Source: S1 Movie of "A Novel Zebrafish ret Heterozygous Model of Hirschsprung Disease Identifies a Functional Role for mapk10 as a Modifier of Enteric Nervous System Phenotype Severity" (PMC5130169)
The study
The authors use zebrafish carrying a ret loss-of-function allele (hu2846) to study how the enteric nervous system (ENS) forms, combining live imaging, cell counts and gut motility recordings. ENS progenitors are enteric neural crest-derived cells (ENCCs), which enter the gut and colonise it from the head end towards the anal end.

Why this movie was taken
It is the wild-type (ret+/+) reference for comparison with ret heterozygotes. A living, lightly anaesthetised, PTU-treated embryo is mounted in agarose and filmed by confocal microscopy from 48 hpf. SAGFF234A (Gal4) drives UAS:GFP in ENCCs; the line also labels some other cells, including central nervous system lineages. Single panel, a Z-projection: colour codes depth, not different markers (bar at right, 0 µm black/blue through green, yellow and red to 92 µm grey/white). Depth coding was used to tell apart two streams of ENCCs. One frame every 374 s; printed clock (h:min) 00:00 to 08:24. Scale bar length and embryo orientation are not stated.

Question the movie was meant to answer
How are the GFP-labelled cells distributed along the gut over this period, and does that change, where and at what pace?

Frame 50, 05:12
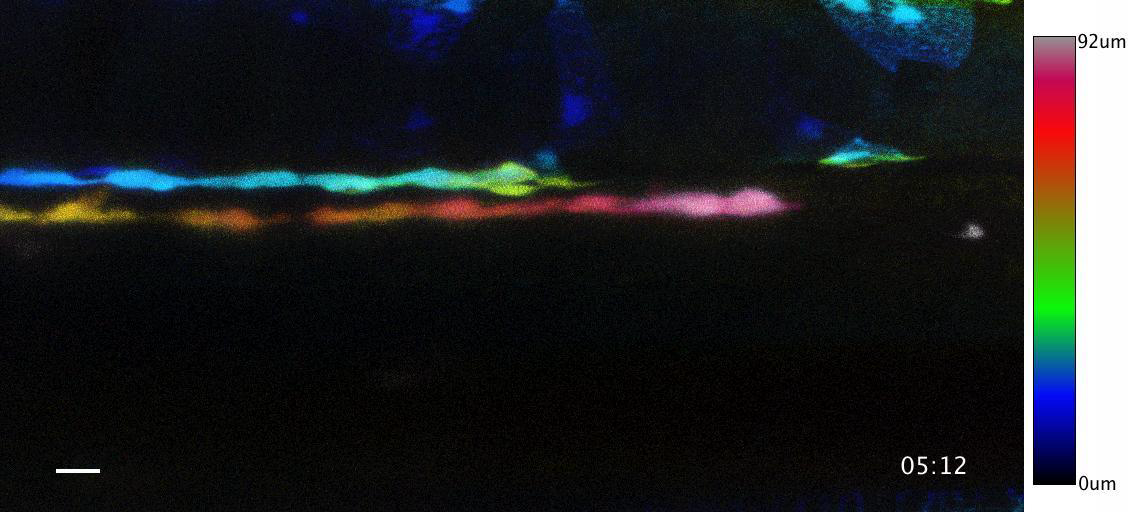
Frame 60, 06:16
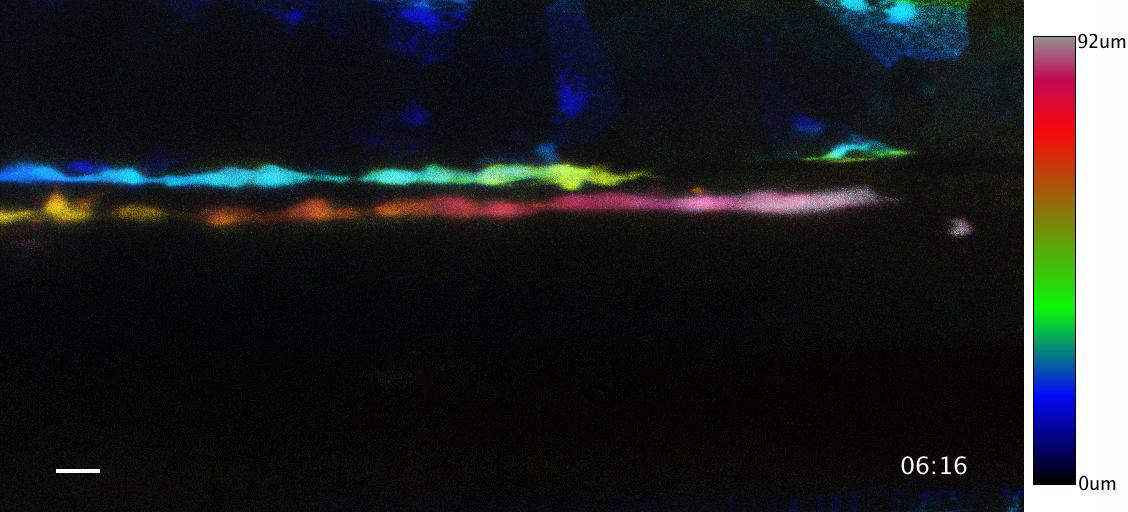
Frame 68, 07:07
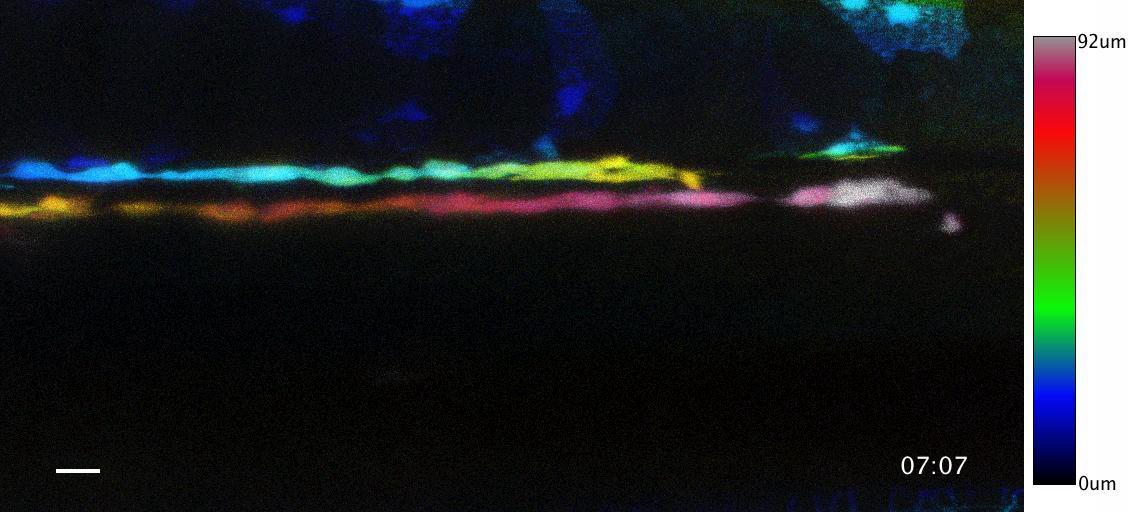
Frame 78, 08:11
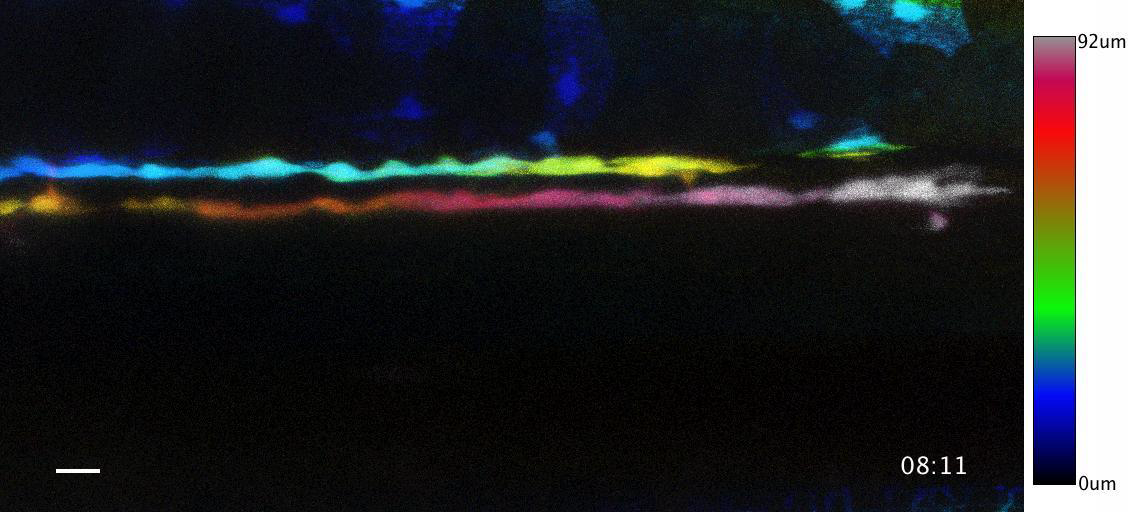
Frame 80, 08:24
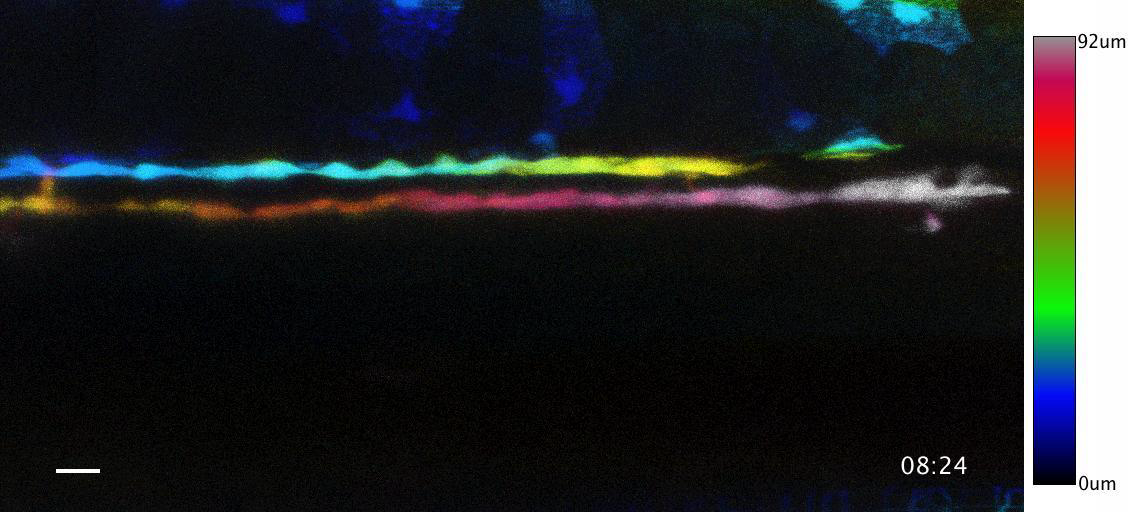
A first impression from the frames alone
Deep leaders separate visibly from followers, send out a new process while apart, then rejoin. Seen: the neck behind the leaders thins from about frame 64, is nearly dark at frames 68-73, a fine process reaches ahead by frame 73, and a link is visible again by frame 78 as followers stretch forward and the leaders' rear draws out. Established: in mouse gut, isolated ENCCs generally migrate less directionally than those in chains. Inference: leaders may not need continuous follower contact to polarise forward, while their slow body movement allows rejoining. A very fine bridge could persist below detection.

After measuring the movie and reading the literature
Front gut nerve-precursor cells briefly lose visible link
In one living zebrafish embryo the front group of gut nerve-precursor cells lost its visible link to the cells behind for about half an hour, hardly moved while the followers caught up, and grew most of a new forward process only as the link came back.

Two limits come first. This movie cannot show that cell membranes truly parted, and comparisons within it mostly speak against contact loss as the cause of the leaders' pause. The count is one event in one chain of one embryo.

Nerve precursors colonise the zebrafish gut as two chains. Near the end of this wild-type movie the leading group of one chain parts visibly from the cells behind. The neck drops from 80 grey levels at frame 65 to 9-16 at frames 69-73, inside the range of empty gut, and is clearly back by frame 74. The dark period lasts about half an hour. Drift, saturation, spliced frames and depth clipping do not explain it. A thin bridge could: an added faint line would be missed, and a fine thread is visible in another gap of the same chain early on.

Leader cells hardly moved once the gap was complete. Follower tips drew back, then advanced about 40 pixels and closed it. The fine process ahead was barely above background at frames 71-72, weak at 73, and grew mainly from frame 74 on, as the link returned; an upward finger did appear at frame 71. So protrusion while apart is real but brief, and does not show that leaders stay polarised without followers.

Did contact loss slow the leaders? For it: cutting trunk neural crest chains in zebrafish makes leaders pause until followers touch them again, solitary precursors in mouse gut are slow, and one lone cell here drifted backward until the chain reached it. Against it: only one of three front slowdowns goes with a broken neck, and slowing began before the break. Leader shifts of one pixel or less occur in 17 of 23 usable intervals, nearly all with the chain intact. Early on, the front advanced fast while a thread was all that joined its section to the rear. Ordinary stop-and-go movement is the better account. A bright separate cell coming within 8-16 pixels along the gut is a weaker rival.

The heterozygote movie has no such event (0 of 1). There a cell ahead was joined by about frame 19, yet the front did not advance before frame 43.

The source paper gives mean front speed and start and end stills only. The nearest opened paper is the trunk gap-ablation study; broken chains and solitary cells are reported in mouse gut. What remains is one spontaneous example in intact fish gut. Membrane-labelled imaging and follower ablation are the missing tests.

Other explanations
1) Thin bridge below detection. For: added-line test and the visible thread in the early gap. Against: f69-70 reads as empty gut. Probability 0.6; not resolvable here.
2) Pause due to contact loss. For and against as above. Probability 0.25.
3) The separate bright triangular cell stalls the leaders or triggers the process. For: the distance to the front shrinks from 66 px (f61) to 16 (f69) and 8 (f73) along the gut, with the cell about 20 px below, as the front slows. Against: no visible contact; at the f41-49 stall it was 185-196 px away. Probability 0.2.
4) Depth clipping or focus loss. Against: mid-scale depth on both sides, smooth change. Probability 0.05.
5) Leader division or rounding. No division seen; leader mass 297-349 thousand throughout. Probability 0.05.

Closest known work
Nearest: PMC4893160 (opened in passages), zebrafish trunk neural crest. After gap ablation the severed leader or group repolarises backward and pauses, followers advance, and the leader resumes on re-contact. Same order of events. Differs: laser-made gap, trunk crest, backward repolarisation; here spontaneous, enteric, with an upward finger and weak forward process. 
PMC4101823 (opened in passages), mouse gut explants: transiently solitary ENCCs are common near the wavefront, mostly for 2-3 h, slower and less caudal; chains that broke are mentioned; front cells extend processes in varied directions. Differs: explant, single cells. 
PMC3367809 and PMC2913244: abstracts only. PMC5130169: source, silent.
Left as new: only one spontaneous example, lasting about half an hour, in intact fish gut.

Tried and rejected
Contact loss as the cause of the pause: not supported by comparison (1 of 3 slowdowns with a broken neck; an early near-dark gap with a fast front). Absence of a bridge: the added-line test shows a fine thread would be missed. Region-based drift registration was unreliable on moving dorsal cells; a spindle-cell template was used. Leader matching failed at f77-79 (r 0.19) and was weak before f63; in the whole-movie version 16 of 39 intervals fell below r 0.8 and were not used, and its windows give smaller shifts at f65-71 (5, 3, 2, the last at r 0.68) than the tracked window. Threshold 45 can merge the triangular cell with the leader tip at f71-73, so it was not used. In S2 the cell ahead of the deep front was joined at about f17-19, yet the front stayed at 457-474 to f43. Searches found no matching event, in open titles and abstracts only.

